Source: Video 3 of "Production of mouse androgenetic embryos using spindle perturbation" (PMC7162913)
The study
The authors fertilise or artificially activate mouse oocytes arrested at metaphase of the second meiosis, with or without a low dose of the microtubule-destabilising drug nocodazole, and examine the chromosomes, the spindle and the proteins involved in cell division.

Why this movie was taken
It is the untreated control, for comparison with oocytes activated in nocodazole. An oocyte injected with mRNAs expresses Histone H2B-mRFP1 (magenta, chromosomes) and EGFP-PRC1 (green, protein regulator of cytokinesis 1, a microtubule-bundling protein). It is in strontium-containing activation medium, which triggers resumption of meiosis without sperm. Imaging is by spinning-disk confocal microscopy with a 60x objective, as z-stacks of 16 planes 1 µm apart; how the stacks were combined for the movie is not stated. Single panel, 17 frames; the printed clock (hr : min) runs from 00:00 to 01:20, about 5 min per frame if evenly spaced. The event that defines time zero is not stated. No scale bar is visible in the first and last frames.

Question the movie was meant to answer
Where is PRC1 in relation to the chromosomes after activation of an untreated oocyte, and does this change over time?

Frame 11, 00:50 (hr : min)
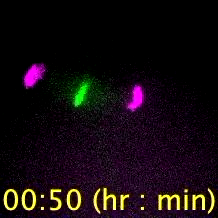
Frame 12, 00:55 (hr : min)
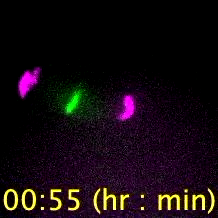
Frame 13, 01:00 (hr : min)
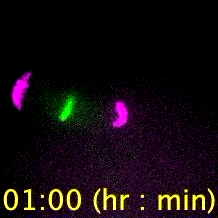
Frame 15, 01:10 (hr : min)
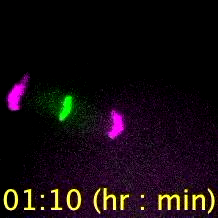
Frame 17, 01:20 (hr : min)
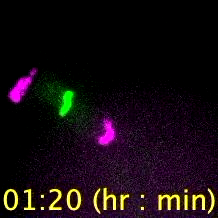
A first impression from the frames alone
Several changes cluster at 01:00-01:10, as if the egg switches mechanical mode. The PRC1 plate travels sideways around the egg from about 00:25, fastest near 00:30-00:40, by well over half the distance between the sets in total. Its movement across the field then almost stops at about 01:00, and after 01:05 it shifts slightly back outward while the retained set keeps sinking. In the same 10 minutes the midzone bend starts to reverse, the feathered cortical end of the plate fills in, the faint flanking PRC1 changes sides and the outline begins to narrow on both sides. Each change is modest, but their coincidence suggests one event. Inference: a one-sided furrow that pushes the spindle along may become a two-sided ring that clamps the midzone. A change in egg contact or rolling could also stop the travel.

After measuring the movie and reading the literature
Dividing egg's midzone stops sliding, then bulges outward
In one untreated mouse egg throwing off its second polar body, the plate between the two chromosome sets slides around the egg, slows, and then moves back outward while the spindle keeps turning, over about 20 minutes and not as one sudden switch.

When a mouse egg resumes meiosis, its spindle lies parallel to the surface and must turn so that one chromosome set leaves in the polar body. The first reader proposed that several changes at 01:00-01:10 mark a switch from one-sided pushing to two-sided clamping.

The tests that claim needs cannot be run: membrane, active RhoA and myosin are not imaged, and no zona or first polar body is visible to exclude rolling. The test of coincidence came out against it. Fitted breaks run from about 50-52 min (PRC1 flanks) through 55-58 (depth, bend, sideways position) and 63 (angle around the egg) to 69 (faster tilt), and the order survives leaving out any frame. Several are one movement measured in different ways.

Most component changes are nevertheless real in this one egg. The plate travels about 65 px, its step falls from about 9 to 3 px, and it moves back outward while the retained set keeps sinking. The midzone goes from 8.8 px inward at frame 12 to 7.9 px outward at frame 17. Faint PRC1 shifts to the extruded side between frames 14 and 15. The outer end of the plate sharpens slightly, without a change in its intensity balance. Two-sided narrowing is not supported. A fitted egg outline moves 12-15 px the other way in the same frames, so part of the stop is egg displacement.

The best account is continuous: the spindle travels and turns, its outer half emerges, and the midzone settles at the polar-body neck, where the authors' Fig 3e outline puts it at 80 min. The unilateral-to-bilateral furrow sequence is already in print for Sr-activated mouse eggs (PMC3179692), as are opposing inward and outward forces, spindle bending, and a hemi-ring that closes only after rotation (PMC8448345). Here tilt still accelerates after 01:09, which speaks against closure at 01:00-01:10.

Other eggs give mixed support. In Video 4 the anillin mass also stops advancing while the sets keep turning (1 of 1 long enough), and anillin is on both sides of the midzone from 00:15. But in Video 1 the tubulin midzone is bowed outward in 5 of 5 frames during travel, so the inward bow did not repeat; projection may contribute to its sign.

What may be new is small: the order of travel stop, outward bend and PRC1 flank shift in one egg. The paper shows stills on either side of this interval but does not measure it. Membrane and active RhoA imaged with PRC1 every minute in several eggs would decide it.

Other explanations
1) One-sided furrow becoming a two-sided ring that clamps the midzone (first reader): about 0.3 as a contributor, 0.1 as one discrete switch at 01:00-01:10. FOR: sharper outer edge, by-eye notches at frames 16-17, travel ends before turning ends. AGAINST: breaks spread over 50-70 min; tilt accelerates from about 69 min, whereas PMC8448345 finds the RhoA hemi-ring open until rotation ends; Video 4 anillin is on the outer and inner sides of the midzone already at 00:15, though projected; retained arm does not narrow.
2) Egg displacement or rolling makes the stop: about 0.35 as a contributor, 0.1 as sole cause. FOR: fitted egg centre moves 12-15 px in the same frames. AGAINST: translation cannot reverse the bend or swap the flanks. Rolling is untestable (no zona or polar body 1 visible); the circle fit may be biased as cytoplasm leaves the polar-body flank.
3) Projection: the spindle turns in depth so that the 2D bend changes sign. About 0.25 as a contributor, raised because the bend sign differs in Video 1. AGAINST: set separation stays 98-104 px over frames 12-17.
4) Display, focus or saturation: below 0.05 for positions and bend; possible for small width and edge changes.

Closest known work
Nearest: PMC3179692 (passages opened). Sr-activated mouse eggs; the midzone first induces a unilateral furrow that, with cap protrusion, rotates the spindle; after rotation bilateral furrows form at the shoulders. Same: this is the one-sided to two-sided sequence the first reader inferred. Differs: no PRC1, and no plate travel, stop or bend reversal in the passages read.
PMC8448345 (opened): inward furrow against outward chromosome attraction; spindle bending noted in experiments and modelled; hemi-ring open until rotation ends, then closes at the polar-body base; spin around the periphery in 10 of 35 PLK1-inhibited eggs; late flows at collapse of the protrusion. Differs: no PRC1 flank or late bend reversal in the passages read.
PMC7341875 (passages opened): meiosis I; rapid midzone movement delays furrowing, then both sides ingress at the midzone. Differs: meiosis I, movement into the protrusion.
Left as new: in one egg, the order of travel stop, outward bend and shift of PRC1 to the extruded half-spindle.

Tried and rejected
Single simultaneous switch: breaks spread over about 50-70 min, stable to leaving out any frame. Narrowing on both sides: none on the retained arm. Filling-in by intensity ratio: no step. Inward bow as a general feature of travelling control spindles: Video 1 tubulin is bowed outward in 5 of 5 frames (a first background-naive measure in a check also gave the outward sign). First circle fit with free ramp depth was degenerate, repeated with fixed depth, three radii and a block bootstrap. Anillin depth in Video 4 too noisy to test the outward step. Chromosome-channel haze not used for furrow shape because it brightens over time.

